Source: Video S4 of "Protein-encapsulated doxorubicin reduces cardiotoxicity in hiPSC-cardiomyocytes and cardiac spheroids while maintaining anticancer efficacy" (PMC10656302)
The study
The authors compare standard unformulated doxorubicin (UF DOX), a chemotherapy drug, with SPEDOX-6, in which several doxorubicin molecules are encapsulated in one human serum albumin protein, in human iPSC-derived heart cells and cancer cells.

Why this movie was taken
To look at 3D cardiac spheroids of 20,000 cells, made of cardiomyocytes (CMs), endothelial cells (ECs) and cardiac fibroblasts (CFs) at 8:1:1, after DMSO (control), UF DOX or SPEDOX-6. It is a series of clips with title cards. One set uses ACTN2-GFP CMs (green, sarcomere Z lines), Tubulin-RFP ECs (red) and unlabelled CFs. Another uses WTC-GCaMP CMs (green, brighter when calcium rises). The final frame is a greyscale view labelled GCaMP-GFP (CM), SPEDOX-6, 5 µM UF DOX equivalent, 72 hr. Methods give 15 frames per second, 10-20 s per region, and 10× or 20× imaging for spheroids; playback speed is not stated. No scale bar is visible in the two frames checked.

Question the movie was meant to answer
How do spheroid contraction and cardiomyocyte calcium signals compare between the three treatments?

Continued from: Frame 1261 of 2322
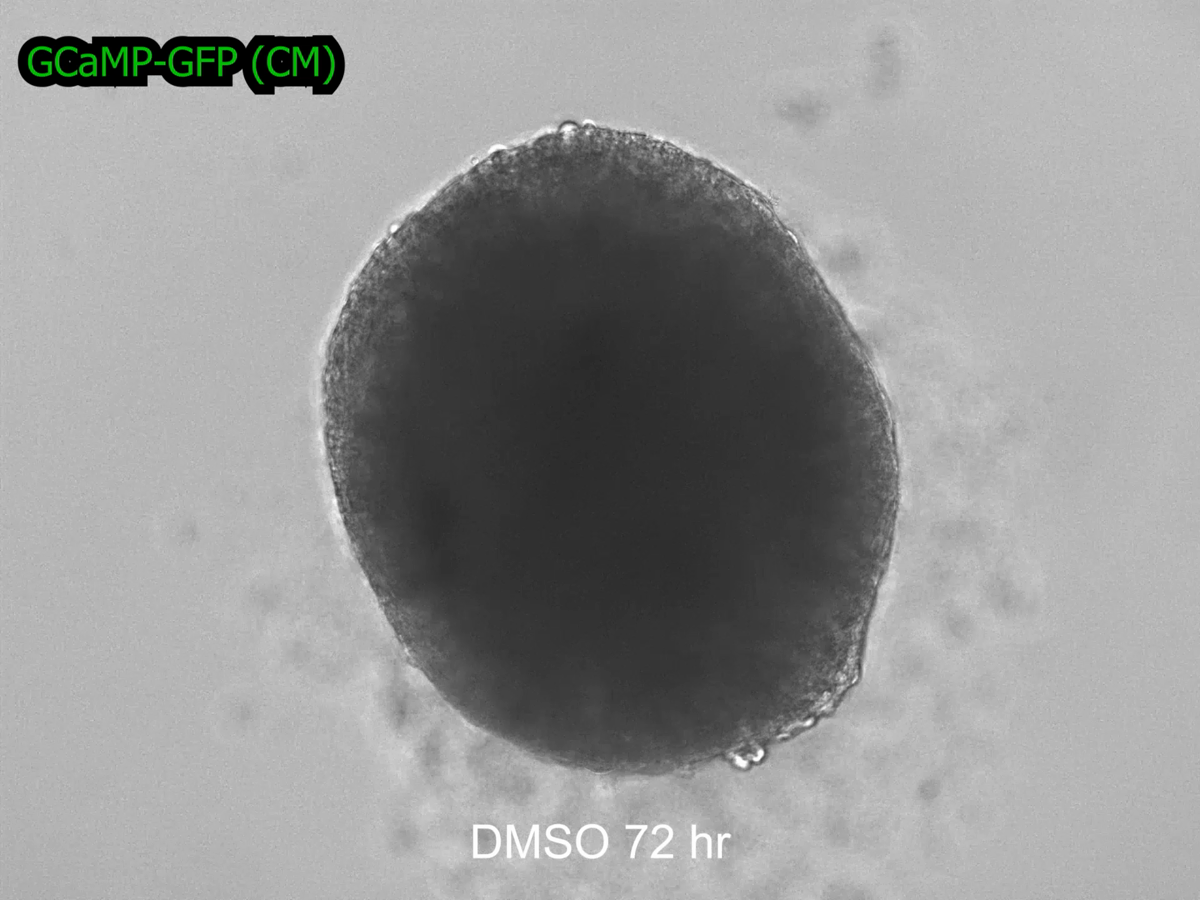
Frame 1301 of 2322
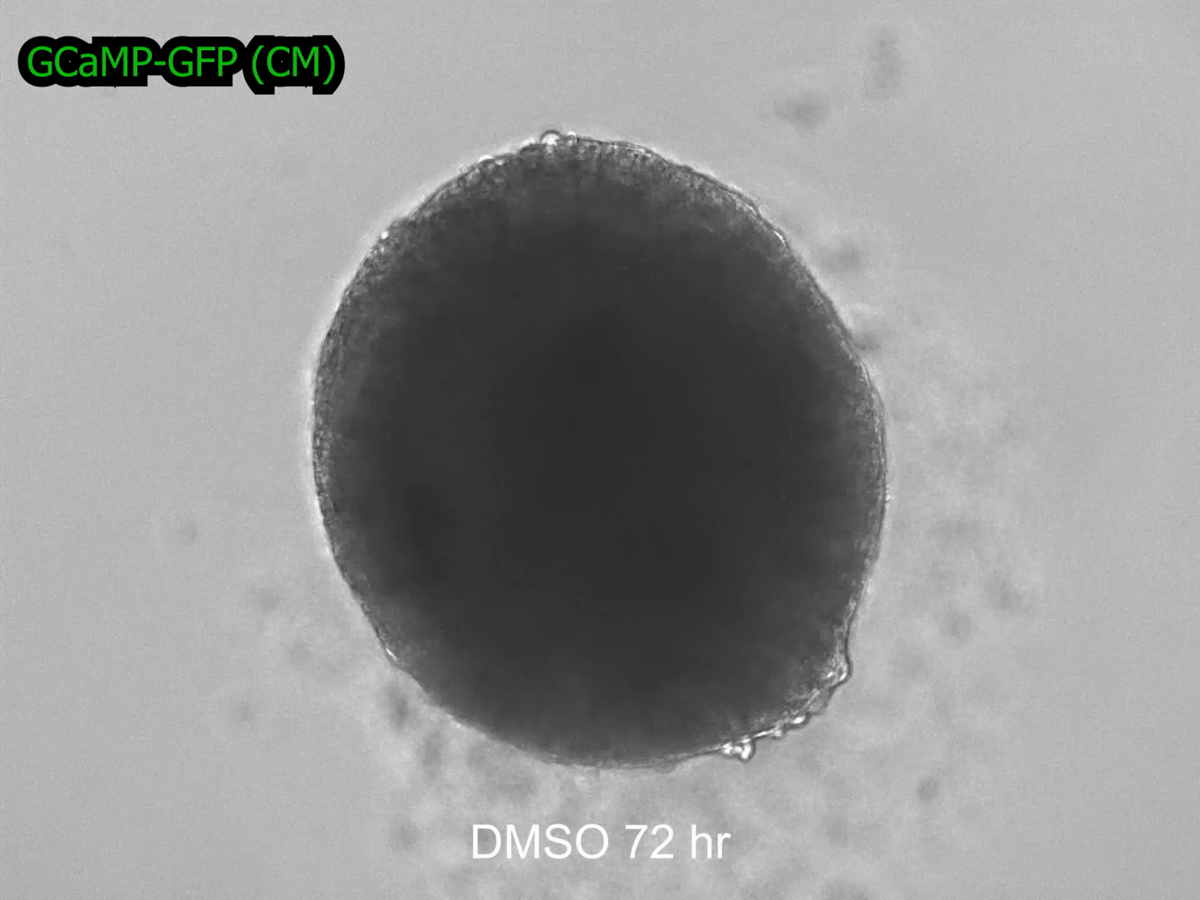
The cardiomyocytes of this DMSO control have contracted, and transmitted light shows the whole-tissue shape change that the blurred fluorescence clips hinted at. The spheroid holds one shape through most of the interval, then within about four frames shortens by roughly 2% near its long axis and widens by nearly as much across it, so it becomes rounder. Its surface cells move with it and a fold sharpens beside the refractile cluster, while the surrounding loose material stays put, which argues against stage movement. If playback keeps the 15 frames per second of acquisition, the change takes about a third of a second.

Deformation across the whole tissue suggests that many cardiomyocytes shorten nearly together, probably through gap-junction coupling, with adhesions and matrix carrying their force to the surface. Widening across the shortened axis is what a tissue of nearly constant volume should do. The tissue also shifts sideways, perhaps from uneven tension or loose attachment.

Relaxation has not appeared, so rate and rhythm remain unknown for this spheroid. The calcium rise that presumably drives the contraction is not visible yet.

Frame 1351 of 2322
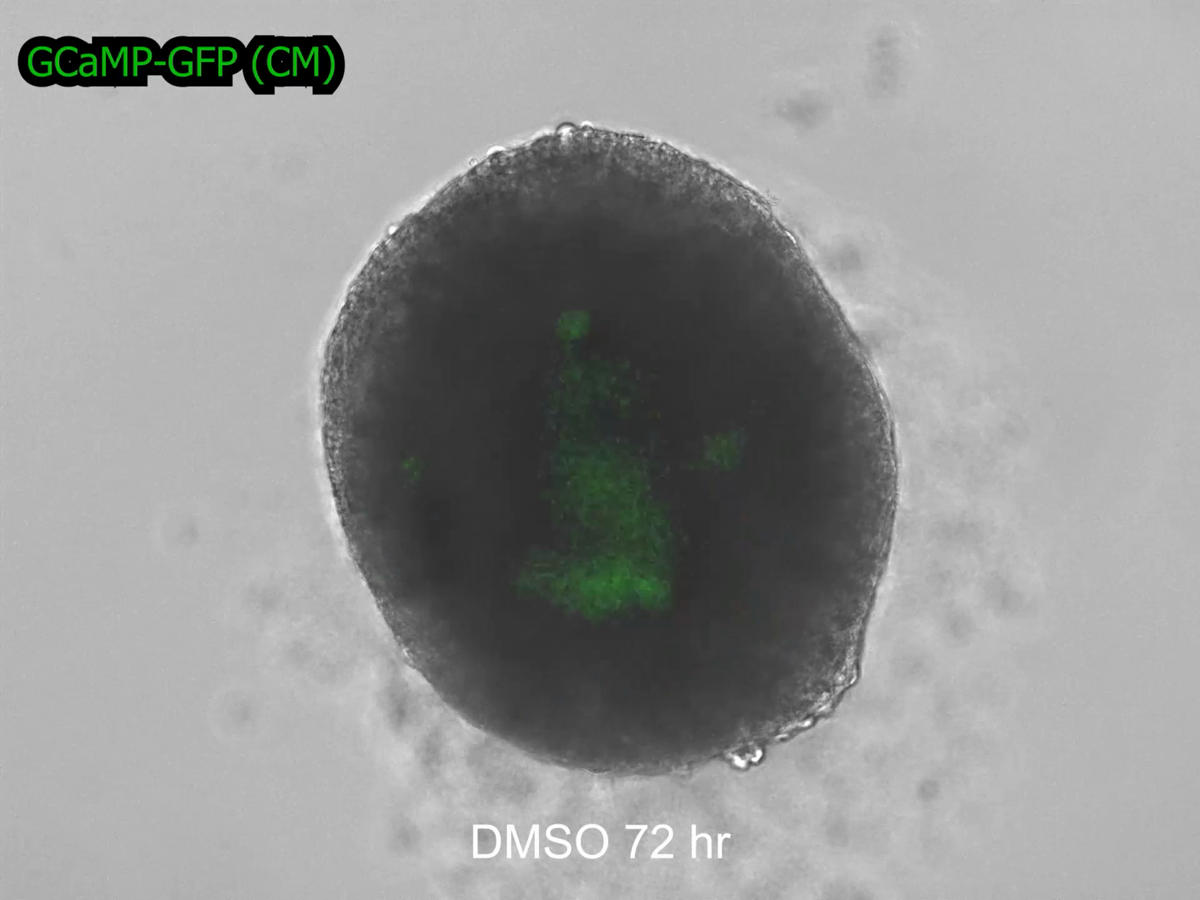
The cardiomyocytes of the DMSO spheroid now complete a calcium transient, and the tissue relaxes as it ends. GCaMP fluorescence goes from undetectable to nearly saturated within eight frames across a broad area, too fast to show where it starts, so excitation probably spreads through well-coupled cells. It stays high for roughly 15 frames, then declines more gradually as SERCA and the sodium-calcium exchanger presumably clear calcium. The spheroid remains rounded through the bright phase and lengthens again as the signal fades.

The last glowing patches include spots that stood out earlier in the decline, so they may clear calcium more slowly, express more GCaMP or lie in better focus. A dim rim need not lack cardiomyocytes: one elongated cell there brightens and fades with the rest.

I was wrong that this view could not report calcium; resting signal was simply below display level. Contraction seemed to precede fluorescence, but indicator lag, thresholding or channel timing could explain this.

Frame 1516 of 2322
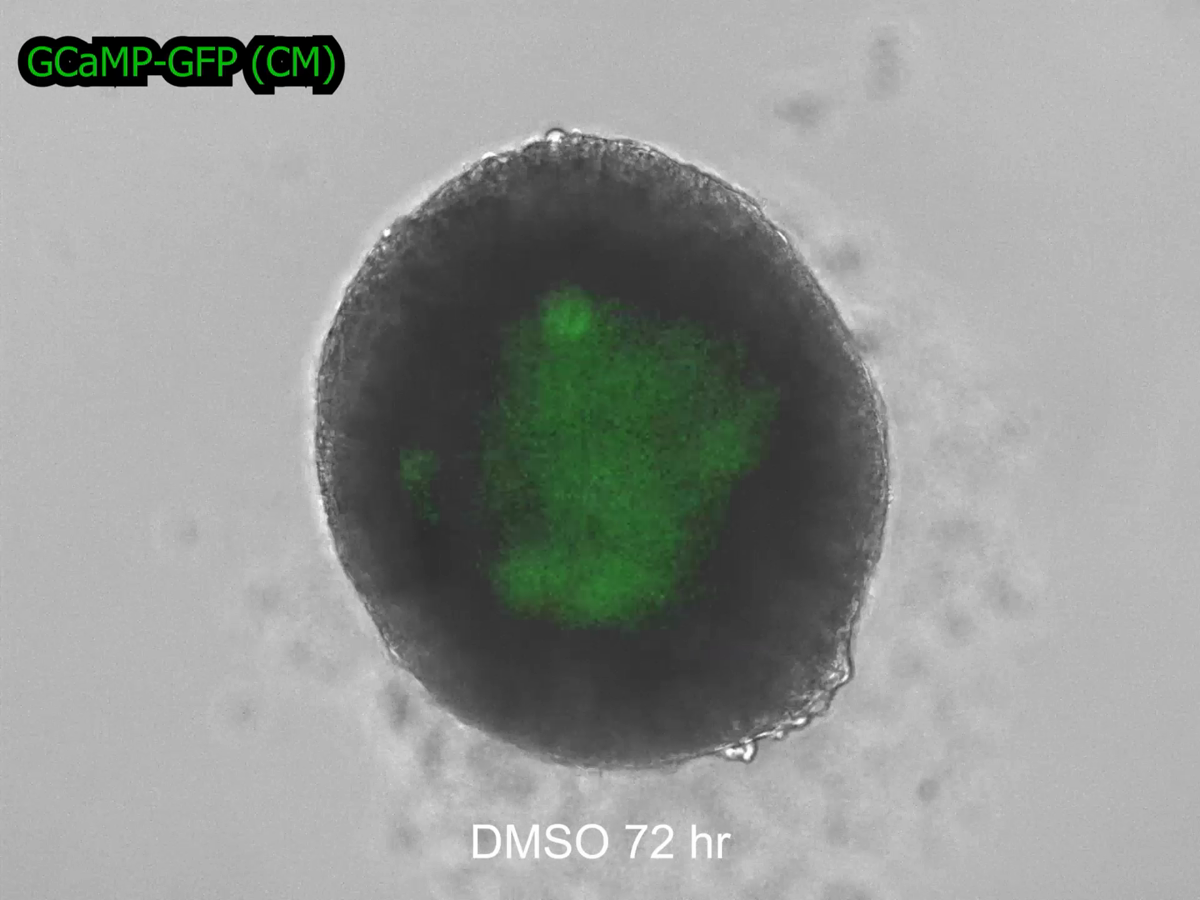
The control cardiomyocytes finish clearing calcium, rest, and then begin a second beat, showing that activity recurs. The last GCaMP disappears within about ten frames, and the spheroid then keeps its relaxed, elongated shape with GCaMP below display level for some 150 frames. In the last few frames the tissue shortens again and GCaMP reappears dim and patchy over a broad central area. This is the start of a transient, since calcium was undetectable a few frames earlier. It begins about 212 frames after the first, roughly 14 seconds if playback matches acquisition, though one interval cannot establish rhythm.

In other work, iPSC-derived cardiomyocytes pace themselves because weak inward-rectifier current lets funny current and calcium cycling depolarise them; that probably drives this slow beat. The ACTN2 control spheroid beat about six times as often, so rate differs widely between untreated spheroids, and slow beating alone cannot be read as drug injury.

The same rounded spot and lower patch that outlasted the earlier decline are among the first to light up, and the tissue is already moving while GCaMP is dim. Fixed differences in GCaMP expression, focus or calcium handling would make such regions cross the display threshold early and leave it late.

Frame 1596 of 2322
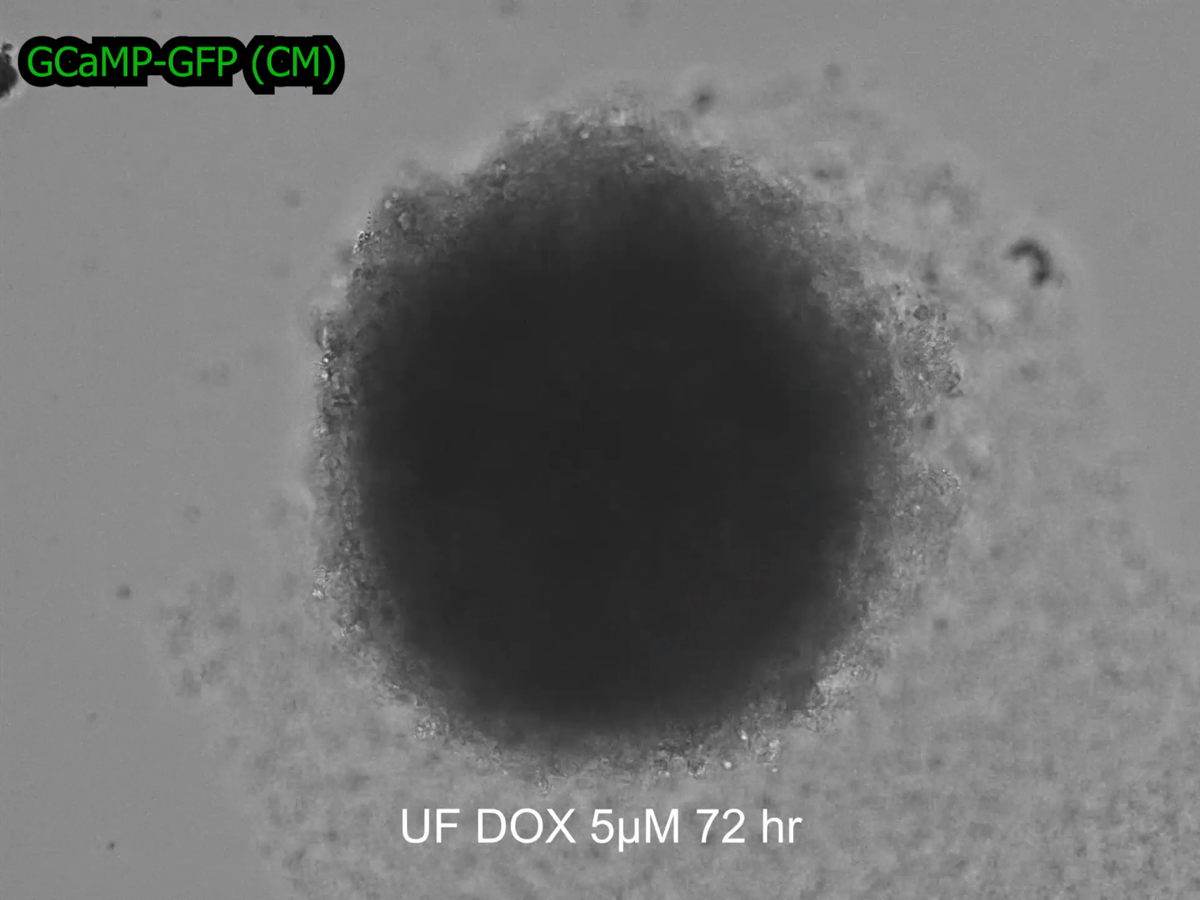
The DMSO cardiomyocytes complete their second calcium transient and fully recover. GCaMP climbs from dim and patchy to saturated within 13 frames while the spheroid completes its shortening to about 2.5% near the long axis. It fades to undetectable by about frame 1575 as the tissue returns to its elongated shape, probably through SERCA and sodium-calcium exchange. The whole transient lasts about 55 to 60 frames, close to the first, and shape follows it just as closely, so excitation and contraction stay coupled from beat to beat.

The movie then cuts to a different spheroid, after 72 hours in 5 µM unformulated doxorubicin. Its outer tissue lacks the control's smooth border: rounded, granular cells sit loosely around a dark core, with abundant shed material. This suggests peripheral cell death and failing adhesion, and strengthens the injury reading of the earlier ACTN2-poor rim. GCaMP is undetectable, but so is calcium in resting controls, so one moment cannot establish arrest.

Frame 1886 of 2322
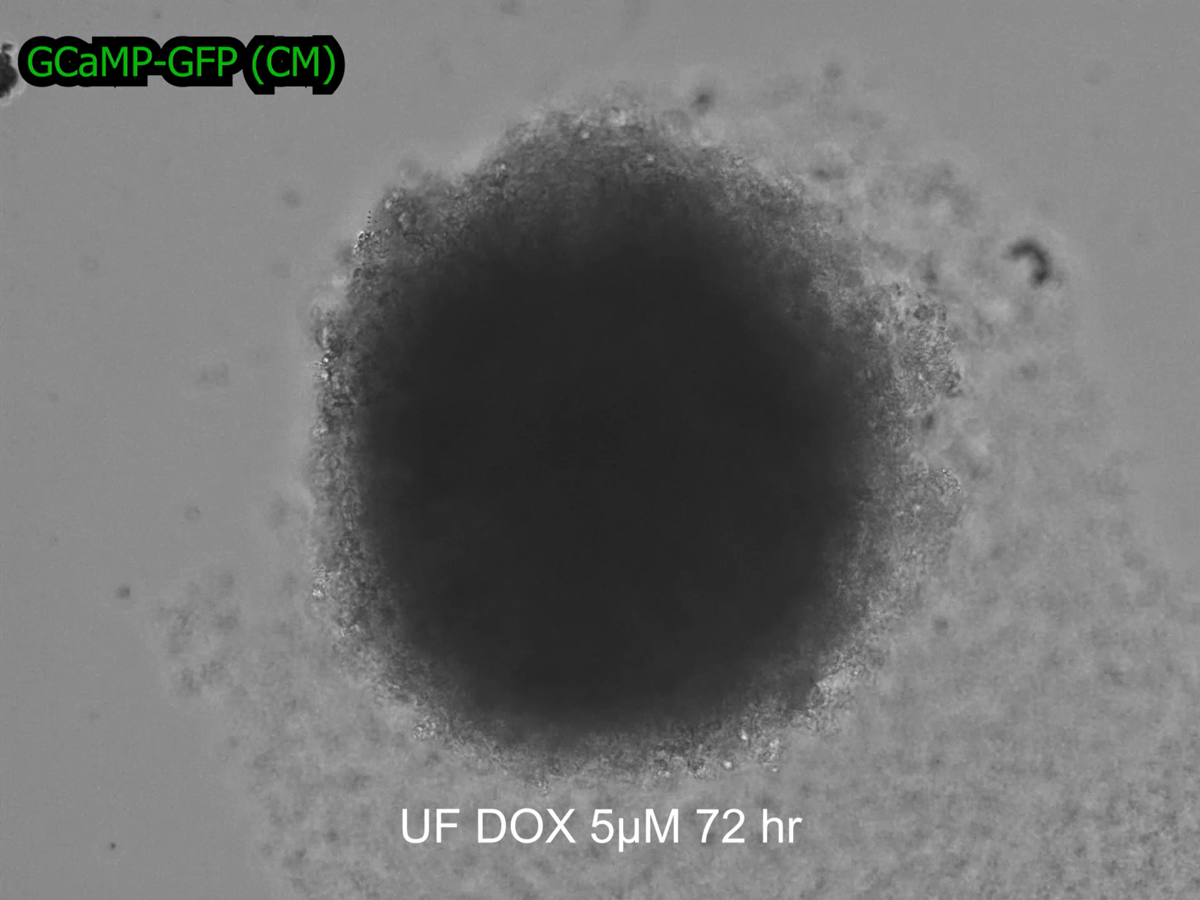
The cardiomyocytes in the unformulated-doxorubicin spheroid show neither a calcium transient nor a contraction. GCaMP stays undetectable and the rim holds its position across 290 frames, about 19 seconds if playback matches acquisition, and no spheroid diameter changes by even a tenth of a percent, against about 2.5% in the control beat. Control transients lasted over 50 frames, so one like them could not have slipped past unseen, and the clip outlasts the control's 212-frame interval. This agrees with the still ACTN2 spheroid given the same drug. Weaker activity below display level, or rarer beats, could still be missed.

Losing calcium signal and movement together suggests a failure that reaches beyond the myofilaments, since sarcomere damage alone should leave calcium cycling. Pacemaking, calcium release or the cells themselves may have failed, perhaps through mitochondrial injury, and dead cells may have lost GCaMP. Sarcomere damage may coexist, because dying cells could lose calcium cycling and contractile structure together. Sustained calcium overload finds no support, but absent reporter could hide it.

The granular rim and surrounding material do not visibly detach or spread, so that damage predates the clip.

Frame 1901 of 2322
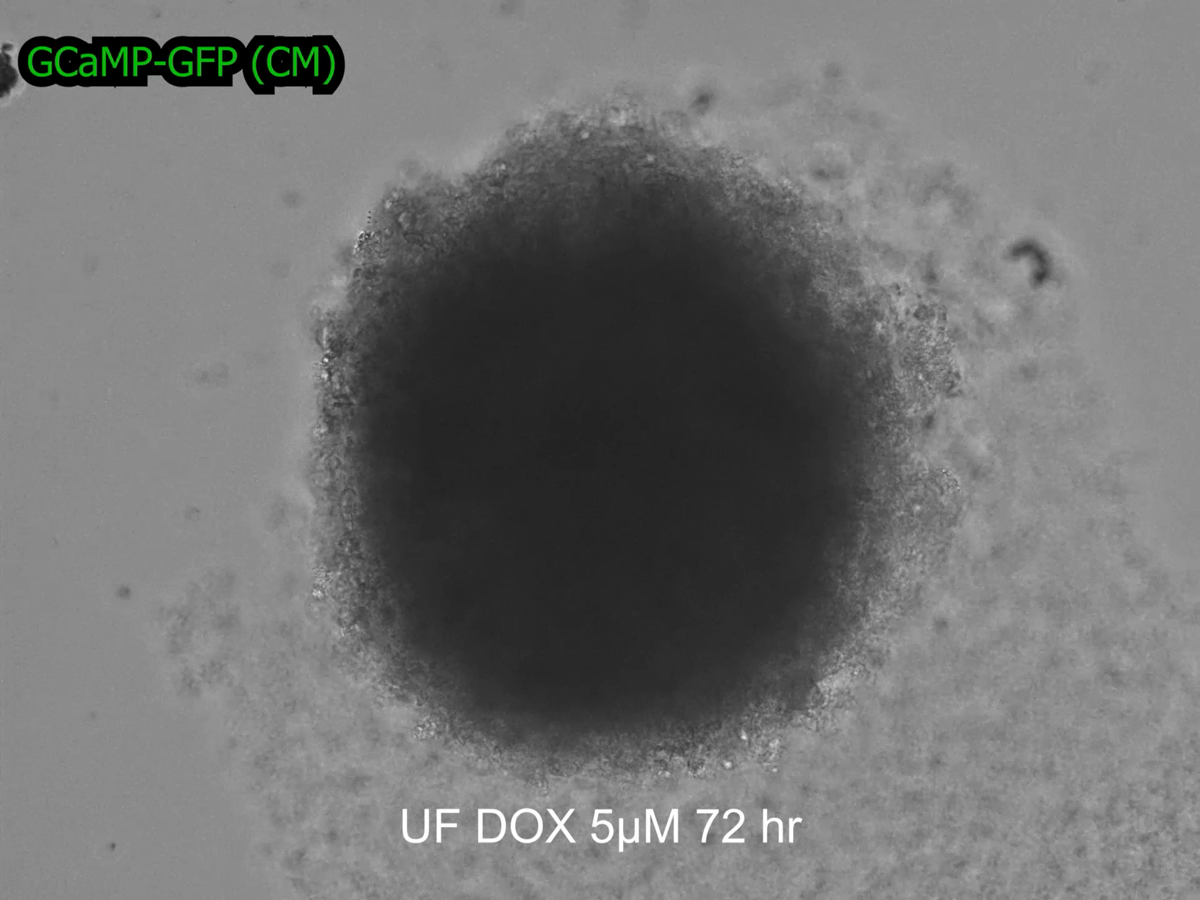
The unformulated-doxorubicin spheroid remains without detectable calcium activity or movement: its cardiomyocytes show no GCaMP rise, and the granular cells along the rim keep their positions relative to one another and to the shed material outside. These moments are only a few frames apart, so they would also catch a beat much briefer than the control's. They cover only about one second if playback matches acquisition, so they add little beyond the longer silence before them and cannot exclude rare beats.

The loose rim cells do not even twitch individually, so there is no sign here of surviving cardiomyocytes beating out of step after losing their coupling, though the opaque core could hide such activity. Membrane voltage is not recorded, so electrical activity without a calcium rise cannot be ruled out.

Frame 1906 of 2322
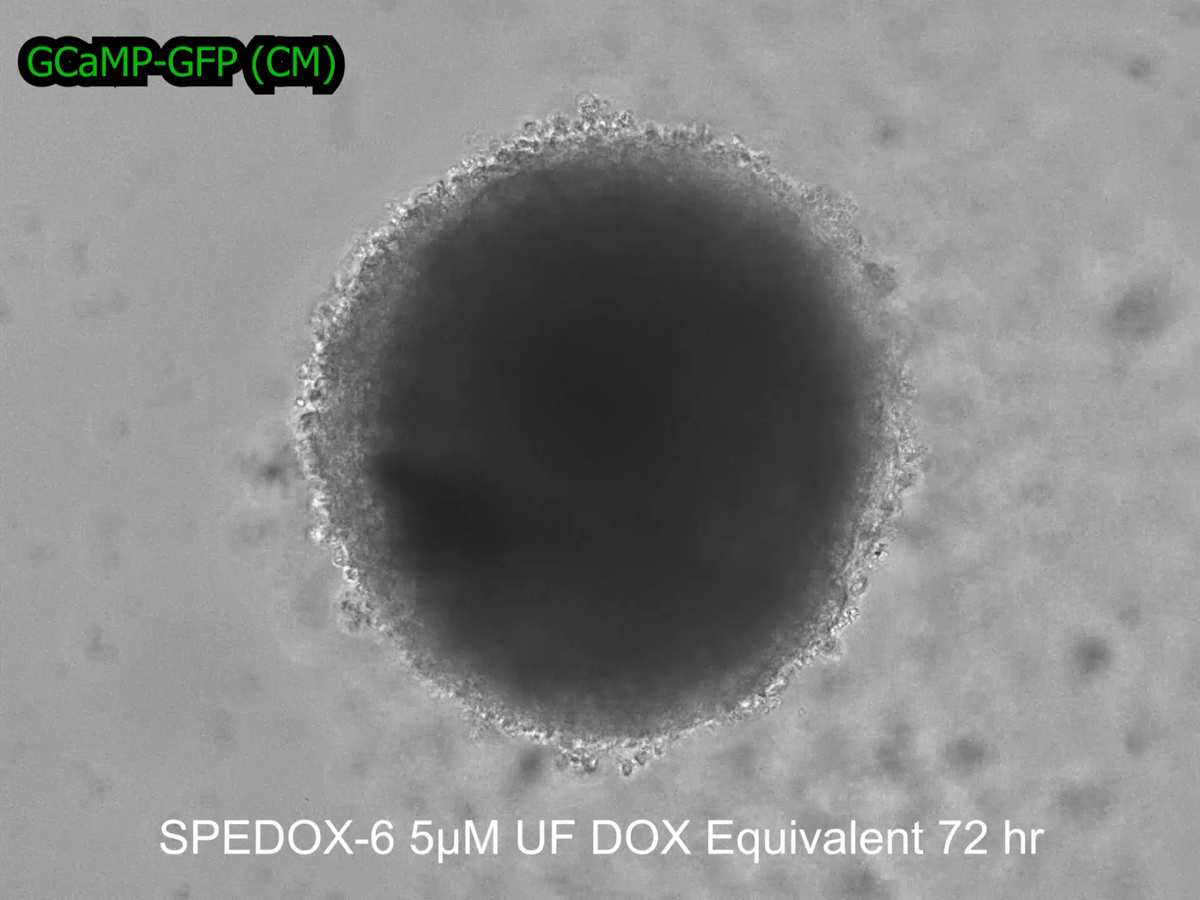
The movie has cut to a separate spheroid given SPEDOX-6 for 72 hours, whose cells still hold together as a compact, nearly round tissue, although its surface is not healthy like the control's. Rounded, refractile cells stud almost the whole circumference, where the DMSO spheroid had a smooth border with only a few. They form a thin layer with a fairly sharp outer edge, unlike the broad, granular fringe and dense shed material around the unformulated-doxorubicin spheroid. Outer cells have probably lost adhesion or begun dying while deeper tissue stays cohesive, so the damage looks intermediate. Slower drug release from albumin could explain this, but one spheroid per condition and different focal planes limit the comparison.

This tempers my earlier suggestion that SPEDOX-6 spares the outer cardiomyocytes: these unlabelled-looking surface cells could include injured ones. GCaMP is undetectable, as in resting controls, so activity cannot be judged yet.

